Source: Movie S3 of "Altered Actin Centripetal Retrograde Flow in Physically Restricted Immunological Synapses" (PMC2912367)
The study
The authors replace the antigen-presenting cell with a supported lipid bilayer on glass, carrying mobile anti-CD3ε antibody that binds and triggers T cell receptors (TCR) on live Jurkat T cells. Thin chromium lines on the glass (about 5 nm high) divide the bilayer and act as barriers to sideways movement of antibody-bound TCR clusters. They track TCR clusters and actin to test how the two are mechanically coupled.

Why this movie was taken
It shows actin in one Jurkat cell forming a synapse on a patterned bilayer (line spacing 3 µm for the matching figure). The cell expresses EGFP-actin, shown here in greyscale; sparse, uneven labelling of filaments gives bright speckles that can be followed. TCR clusters and chromium lines are not shown in this channel. Single panel, spinning-disk confocal, optical slice about 0.5 µm, 37°C, imaged within 10 min of cell landing. One frame per second, 100 frames. Scale bar 4 µm.

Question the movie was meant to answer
Do the actin speckles move, and if so in what direction and how fast in different parts of the contact area?

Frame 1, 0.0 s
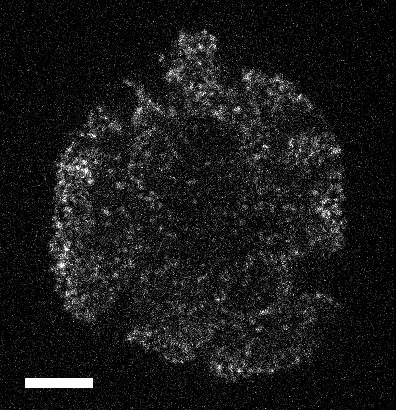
This Jurkat T cell has spread on a bilayer that stands in for an antigen-presenting cell, where anti-CD3ε binds and triggers its T cell receptors. In spreading T cells generally, receptor signalling drives Arp2/3-dependent actin assembly at the rim. New filaments push against the membrane, and the network flows back toward the centre, where it is thinned by disassembly, while myosin II contracts the zone further in. That flow is thought to drag TCR clusters inward. The speckles, places where filaments happen to carry more EGFP-actin, act as marks on the network, so tracking them will show whether it flows, where to and how fast, including across the barriers, which are not visible here.

The cell is already well spread, with a footprint roughly 17–20 µm across. EGFP-actin is densest in a peripheral band a few micrometres wide, and sparse in the middle, as expected for a synapse with a lamellipodial ring around an actin-poor centre. The rim is not uniform: lobes are separated by notches, one broad lobe reaches well beyond its neighbours, and a thin spike beside it could be a filopodium or a fold left by retraction. These lobes probably protrude and retract independently. One frame cannot show flow, and some of the faintest grains are probably detector noise.

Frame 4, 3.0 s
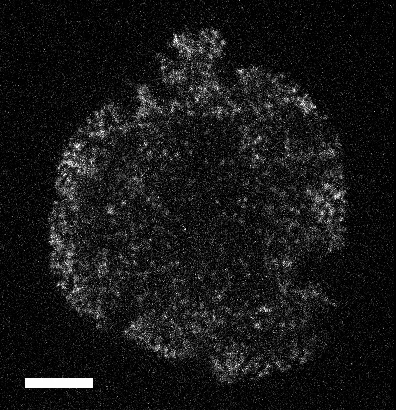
The actin network is flowing inward from the outset and remodelling within seconds, with the edge changing lobe by lobe while the footprint stays about the same size. The protruding lobe widens at its tip from roughly 2 to 3 µm with little forward advance, probably because new filaments are assembling along its flanks. The neighbouring spike loses about its outer micrometre by 2 s, leaving a stub. This fits either a collapsing filopodium or a shrinking retraction remnant, and supports the lobes acting independently. On the lobe's other side, past its shoulder, a rim sector loses about half its EGFP-actin, through disassembly or membrane lifting.

Although single speckles are noisy, the speckle pattern of nearly every sector shifts toward the centre: about 0.1 µm/s in the outer 2.5 µm and about 0.07 µm/s in the next 2 µm. Retrograde flow therefore runs all round the contact, and is faster at the rim. One isolated speckle just inside the band moves inward by only 0.2–0.3 µm. The deep centre has too little actin to measure over 3 s.

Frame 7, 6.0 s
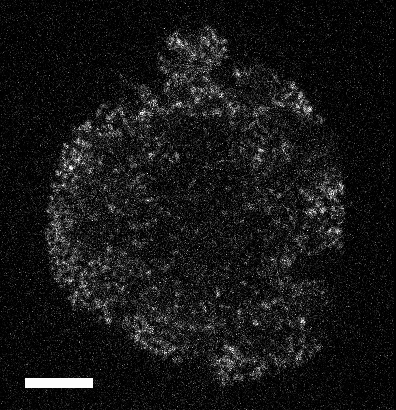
The lobe keeps extending sideways more than forward, while other parts of the rim both gain and lose contact. The lobe's outer part broadens from about 3 to 4 µm, mostly by 6 s and along one flank, and the actin at its tip divides into two dense patches with a gap between them. Assembly has probably become concentrated at two sites. The shoulder next to the lobe, and the rim sector beyond it, keep losing EGFP-actin, consistent with local disassembly or slower assembly; the membrane lifting out of the thin optical slice could look the same. On the opposite lower flank the cell does the reverse, filling a notch in its edge by about 4–6 s, probably by new assembly on both sides of it.

Inward flow continues beneath these changes, at about 0.1 µm/s near the rim and 0.06 µm/s a few micrometres in. Edge shape therefore reflects the local balance between assembly, loss and flow. The isolated speckle noted earlier stays within about 0.1 µm as it dims, so motion is not uniform; dimming could mean filament loss or movement out of focus.

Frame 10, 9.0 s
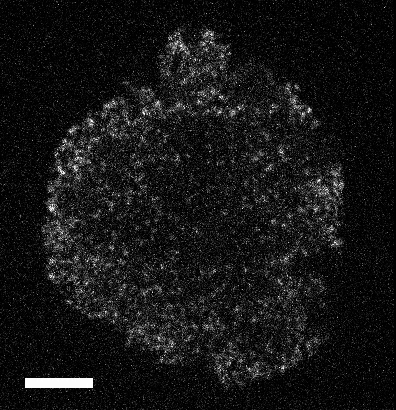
The peripheral actin network keeps flowing inward while most of the cell edge holds nearly still, so assembly at the rim is roughly balancing the flow. On the flank away from the lobe, two EGFP-actin speckles in the band can be paired from 7 to 9 s, and each drifts inward by roughly 0.15–0.2 µm, or just under 0.1 µm/s. The pattern as a whole agrees: about 0.08 µm/s in the outer 2.5 µm and 0.06 µm/s farther in. Some speckles depart from this. Along the same rim one at the edge shifts mainly along the margin, perhaps because one filament patch is replacing another, and a faint group well inside the band barely moves (about 0.1 µm or less).

The lobe keeps its width and two dense tips, while the gap between them deepens slightly, consistent with two separate assembly sites. Beside it, the shoulder continues to lose EGFP-actin; disassembly and lifting remain possible.

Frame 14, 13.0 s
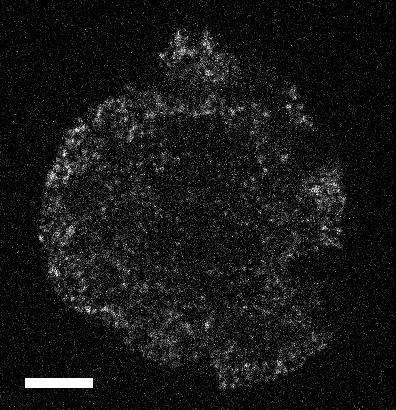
The far flank of the synapse is now advancing while its actin moves inward, the combination expected when assembly at the membrane outpaces retrograde flow. The margin there advances by roughly 0.3–0.5 µm, smoothing out a shallow notch. A bright speckle that marked the edge at 9 s stays nearly in place until 11 s while network appears outside it, then fades, so it was probably overtaken by new assembly.

Nearby, a dense patch inside the band moves about 0.3–0.4 µm inward from 10 to 13 s, or roughly 0.1 µm/s, and a speckle farther along the rim moves a similar distance over 4 s. Across the contact, flow is about 0.09 µm/s in the outer 2.5 µm and 0.06 µm/s farther in, so the inward slowing persists.

The lobe keeps its two tips but loses EGFP-actin between them and its base, leaving a nearly straight row of speckles standing out across the base. Beyond the shoulder, the edge is now about 1 µm farther in than at 9 s. The opposite lower flank also dims beside its notch; disassembly, retraction or membrane lifting could explain these losses.

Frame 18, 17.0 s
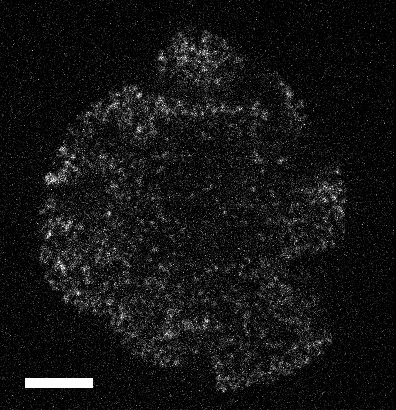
The peripheral actin network is flowing inward, and on the flank away from the lobe it can be followed through every frame. One EGFP-actin speckle that starts at the margin, and another farther along the same flank, each move steadily inward by about 0.5 µm in 4 s, or 0.12–0.14 µm/s. The edge outside them holds or advances slightly, so assembly there must be replacing the network that leaves.

Deeper in the opposite side, an isolated speckle drifts inward by only 0.2–0.3 µm, about 0.07 µm/s. The whole pattern agrees, falling from about 0.1 µm/s near the rim to 0.065 and then roughly 0.03–0.04 µm/s toward the centre.

Movement is not uniform. A dense patch at the margin stays in place from 15 s while nearby rim actin dims, perhaps because local assembly renews it or something resists its flow. A patch inside the upper band slides mainly along the margin. The straight row at the lobe's base stays where it is. In the lobe, EGFP-actin fills much of the gap between the tips, so its two assembly sites were probably transient.

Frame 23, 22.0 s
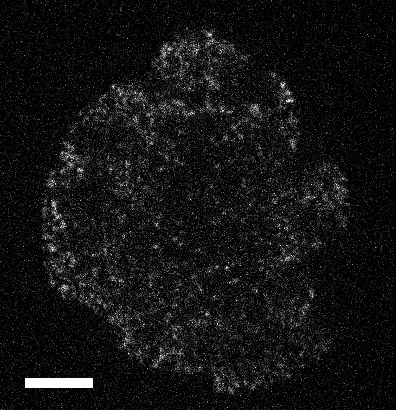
The peripheral network on the flank away from the lobe is flowing inward faster than earlier tracks suggested. A bright EGFP-actin speckle appears at the margin at 19 s and moves in by about 0.6 µm by 22 s, roughly 0.2 µm/s, drawing out into a short streak, while fainter actin lies outside it. This fits a patch that assembled at the membrane and was displaced inward as new network formed behind it.

The nearby dense patch that had held its place since 15 s now shifts inward by roughly 0.4 µm by 19 s, then breaks up and dims, so any resistance or local renewal was brief.

Deep inside, a speckle recognisable throughout shifts only about 0.2 µm in 5 s (around 0.04 µm/s), roughly toward the centre. Together these tracks strengthen the case for slowing inward, though the central movement is near the noise limit.

The shoulder beside the lobe regains actin along its edge, so its earlier loss was reversible; renewed assembly or membrane settling back could explain this.

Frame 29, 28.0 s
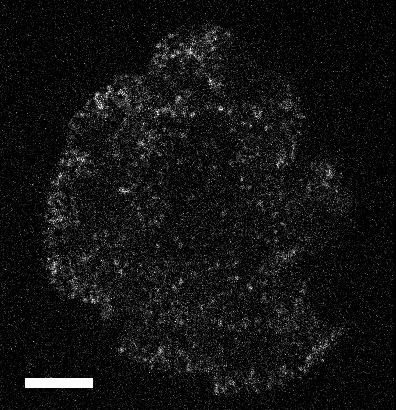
The peripheral network keeps flowing inward on both sides of the cell, but at the lobe's base it barely moves. On the flank next to the lobe, dense patches build at the edge by 25 s. One then moves in by about 0.4 µm in 3 s while fainter actin extends outside it, so assembly is probably feeding both protrusion and flow. On the opposite flank, a dense patch moves inward by about 0.8 µm over 6 s, roughly 0.12 µm/s, as do its neighbours, while rim actin behind and beside them dims. Assembly there has probably fallen while flow continues, though lifting could add to the loss.

The straight row of speckles still spans the lobe's base, and several of them stay within about 0.1–0.2 µm throughout. Speed therefore may not depend on distance from the centre alone. The row could be a contractile actin arc, or network slowed by TCR clusters held at a barrier; neither is visible here. Formin-built arcs label poorly with GFP-actin in other work (PMC5560663), and the row is straight rather than concentric, which makes an arc somewhat less likely.

The lower margin gains a thin actin-rich edge about 3 µm long, while one side of the lobe and a stretch of the lower flank lose EGFP-actin, through disassembly, retraction or lifting.

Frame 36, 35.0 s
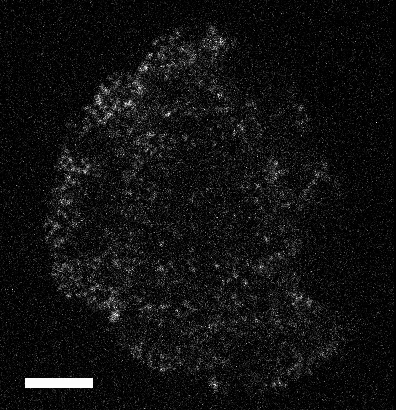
The cell is giving up the sparse side of its contact while it fills the notch on the other side of the lobe. On the sparse side, EGFP-actin in a bulge of the rim fades steadily and the edge withdraws by about 1.3 µm from 28 to 35 s. A patch there still moves inward at roughly 0.1 µm/s, so flow probably continued after assembly behind it had slowed, though lifting could contribute. At the notch, a patch brightens until about 32 s and stays within about 0.2 µm as it fades by 35 s, while speckles beside it move inward by about 0.5 µm. EGFP-actin outside joins the two edges, probably through new assembly.

Just outside the row at the lobe's base, several speckles drift inward by roughly 0.4–0.55 µm in 7 s, 0.07–0.09 µm/s. A speckle in the row itself stays within 0.1 µm until 33 s, then is lost. The local slowing therefore holds; an actin arc or a barrier remains possible.

A deep streak vanishes within about 2 s, by filament turnover or leaving focus. The shoulder and lower margin lose EGFP-actin again, while a dense patch builds at the lower notch, so assembly sites keep shifting.

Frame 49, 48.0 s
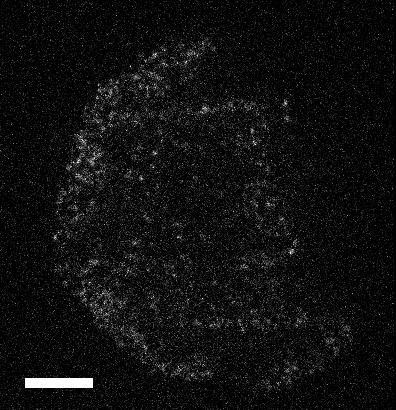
The cell is pulling back in places, so rim assembly no longer keeps pace with actin loss and inward flow all the way round. On the actin-rich flank, a dense EGFP-actin patch becomes prominent by 42 s, then shifts inward and somewhat along the margin by roughly 1.0–1.3 µm by 48 s. At about 0.2 µm/s, this is fast for this cell, while the edge beside it retreats by only about 0.5 µm, so some assembly still continues. The upper margin also draws in. On the sparse side, the loss continues: the outer bulge has almost gone by 37–42 s, and the edge has withdrawn by another 1.5 µm or more, leaving a column of speckles as the new margin. Assembly has probably failed there while flow or retraction emptied the sector; membrane lifting could explain this too. The lower notch does the opposite and fills in, leaving a smooth edge outside the dense patch seen at 35 s, probably through new assembly.

Nearly straight rows of speckles now stand out. Two toward the lower margin are about 3.4 µm apart, near the 3 µm barrier spacing but not equal to it, and the inner one is weak and tilted. The spacing alone therefore says little about whether TCR clusters held at barriers or contractile arcs make the rows, since neither clusters nor lines are visible here.

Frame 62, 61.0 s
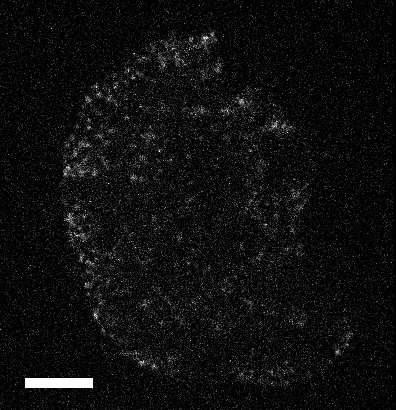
The synapse's peripheral band is breaking into separate assembly sites. On the actin-rich flank, the continuous band of EGFP-actin resolves into clumps divided by a sparse gap that opens at 54–57 s, and the margin beside it draws in by about 0.6–0.8 µm. Farther down, the broad band narrows to a thin rim. Disassembly and flow are probably outrunning assembly there, though lifting from the bilayer could look similar. The smooth dimming of the whole cell is probably mostly bleaching, so only such local differences speak for actin loss.

The sparse side does the reverse. Faint actin appears 2–3 µm outside the old inner column by 52–54 s, and a patch in it then lies about 0.8 µm farther in by 61 s, roughly 0.1 µm/s. This fits renewed protrusion feeding retrograde flow, so the earlier loss there was reversible.

One bright site in the straight row nearest the upper flank stays within about 0.3 µm for 13 s, far slower than rim actin. Its persistence supports local resistance, by a barrier or a stable arc. The row nearest the lower margin fades without shifting, so the rows do not all hold actin equally well.

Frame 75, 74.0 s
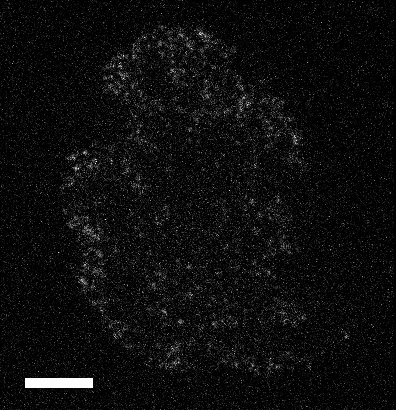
The cell is losing contact along its most actin-rich flank while spreading beside it. The peripheral band there thins by 65 s, and by 68 s a notch about 3 µm deep separates the lobe from the patch below. The loss outpaces the 0.1–0.2 µm/s flow seen earlier, so the network was not simply carried inward. The membrane probably retracted or lifted as adhesion or assembly failed.

The lobe meanwhile becomes a broad, rounded sheet, joining its neighbouring flank, whose margin advances by roughly 1 µm. New assembly probably drives both, so protrusion is being redistributed. Lower margins draw in slightly, and the outlying arc of rim on the sparse side's lower corner shrinks to one small bright patch.

The straight row at the lobe's base dims but stays within about 0.1–0.2 µm as the edges around it change, while a speckle from outside moves in at about 0.04 µm/s, slowing as it reaches the row. That favours a fixed obstacle, such as a barrier holding TCR clusters, though an anchored arc remains possible. The parallel row near the lower margin brightens again by 68 s where it had faded. A deep patch inside the new notch barely moves, consistent with slow central flow.

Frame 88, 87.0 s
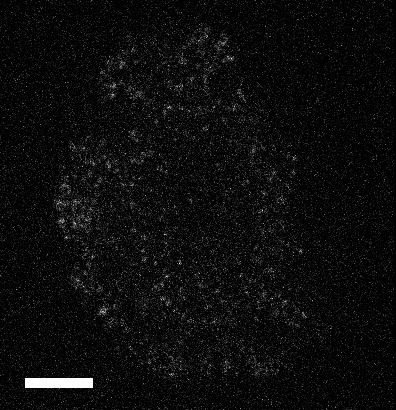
The cell is redistributing protrusion again. The flank below the deep notch, where contact had failed, is spreading: EGFP-actin bridges its two separate patches by 78 s, and the margin then bulges outward by about 0.5 µm by 87 s with a broad actin-rich zone behind it, probably from renewed assembly. The notch itself stays open. The flank on the lobe's other side does the reverse: a dense site at their junction peaks around 78–80 s, then the rim fades from 83 s, through disassembly, retraction or lifting.

The outlying patch stays visible to 80 s and appears to drift inward by about 1 µm by 83 s (roughly 0.1 µm/s) before fading, which fits the earlier flow speeds.

As the lobe's base thins, a straight row about 4 µm long stands out at 85–87 s, within about 0.2 µm of its earlier position. Reappearing at the same place favours a fixed barrier acting through held TCR clusters, although an anchored arc is still possible.

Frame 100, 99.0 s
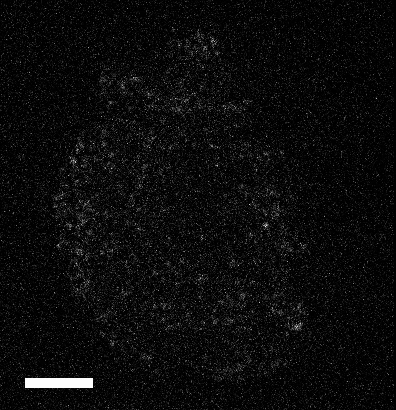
The cell is drawing in its lobe while the flank below the notch stays spread, its edge holding or creeping outward by a few tenths of a micrometre. The flank's dense EGFP-actin zone is brightest at 89–93 s, lengthens into a band along the margin by 95 s, then fades, so the burst of assembly there has probably ended. Some of it shifts inward by about 0.4–0.5 µm from 89 to 95 s (under 0.1 µm/s). The lobe loses actin from one shoulder through disassembly, retraction or lifting; bleaching probably accounts for much of the general dimming. A new dense patch builds by 95 s at the sparse side's lower corner.

The row at the lobe's base persists within about 0.2 µm while the lobe shrinks, again favouring a fixed barrier over a free arc. A speckle inside the sparse side's margin also barely moves from 95 to 99 s.

Overall, the speckles flow inward all round the contact, at about 0.1 µm/s near the rim with bursts near 0.2 µm/s, 0.05–0.07 µm/s a few micrometres in, and 0.03–0.05 µm/s deeper. Near the centre they hardly move. Slowing inward is therefore a general feature of this cell, with extra slowing at the lobe's base.

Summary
In this T cell, anti-CD3ε on the bilayer engages the TCR, and signalling probably drives actin assembly at the rim of the contact. The network formed there moves inward from the first seconds, all round the cell, and is lost on the way, probably by disassembly. The edge advances, holds or withdraws according to the local balance.

Until about 9 s most of the edge held while the lobe widened, one notch filled and the sector past the lobe's shoulder lost actin. From 10–28 s, EGFP-actin patches travelled inward as fainter actin appeared outside some of them, consistent with continued rim assembly. From about 22 to 48 s the sparse side emptied and its edge withdrew by about 3 µm, then spread again by 54 s, while the actin-rich band broke into clumps. A deep notch opened by 68 s, faster than flow could explain, as the lobe broadened; the flank below the notch then spread until about 87 s. By 99 s the lobe and sparse side had drawn in. The smooth dimming of the whole cell was probably mostly bleaching; local losses could be actin loss, retraction or lifting. Myosin and disassembly were not observed directly.

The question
Yes: the speckles move, and nearly everywhere they move inward, although a few slide along the margin. Speed falls with distance from the edge in nearly every interval: about 0.1 µm/s in the outer 2.5 µm (close to the 85–95 nm/s reported for Jurkat lamellipodia on anti-CD3 alone, PMC5778112), 0.05–0.07 µm/s in the next 2 µm, and about 0.03–0.05 µm/s deeper. Near the centre, speckles hardly move and direction is lost. Flow reaches about 0.2 µm/s on the actin-rich flank at 19–22 and 42–48 s. The slowest values are least certain, and long-lived, slow speckles are easiest to follow. At the lobe's base, flow slows locally beyond this trend, but without the line positions this movie cannot show that barriers cause it.

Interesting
1. A straight actin row at the lobe's base stays near one line to 99 s. Speckles move in at about 0.07 µm/s outside it, 0.01 µm/s on it, and 0.03 µm/s just inside, so actin slows at the row and partly recovers. A row near the lower margin also keeps its place, but no such recovery is seen there. TCR clusters held at a barrier might retain actin; an anchored myosin arc could look similar, though GFP-actin labels formin-built arcs poorly (PMC5560663). In a companion movie of the study the lines cross the actin image as dark stripes; none that clear is visible here. Confidence is high for local slowing, low to moderate for cause. Image lines, TCR and myosin together, and compare unpatterned bilayers.

2. Some sectors spread as others fail (68–87 s). They may compete for assembly factors or membrane, or simply fluctuate independently. Confidence is moderate for the pattern, low for coupling. Measure edge cross-correlations in many cells with a membrane marker and TIRF, which would also separate retraction from lifting, then activate Rac locally.

3. A few small actin spots near the centre stay within about 0.2 µm for roughly 40 s, while the network around them is sparse. They may be actin held or repeatedly assembled at a TCR cluster, or slow remnants of the inward flow. WASP-dependent foci form at TCR clusters in primary T cells but were not detected in Jurkat cells on bilayers (PMC4355629), so this identity is doubtful. Confidence is high for persistence, low for cause. Image TCR and WASP with EGFP-actin, and measure recovery after bleaching a spot.

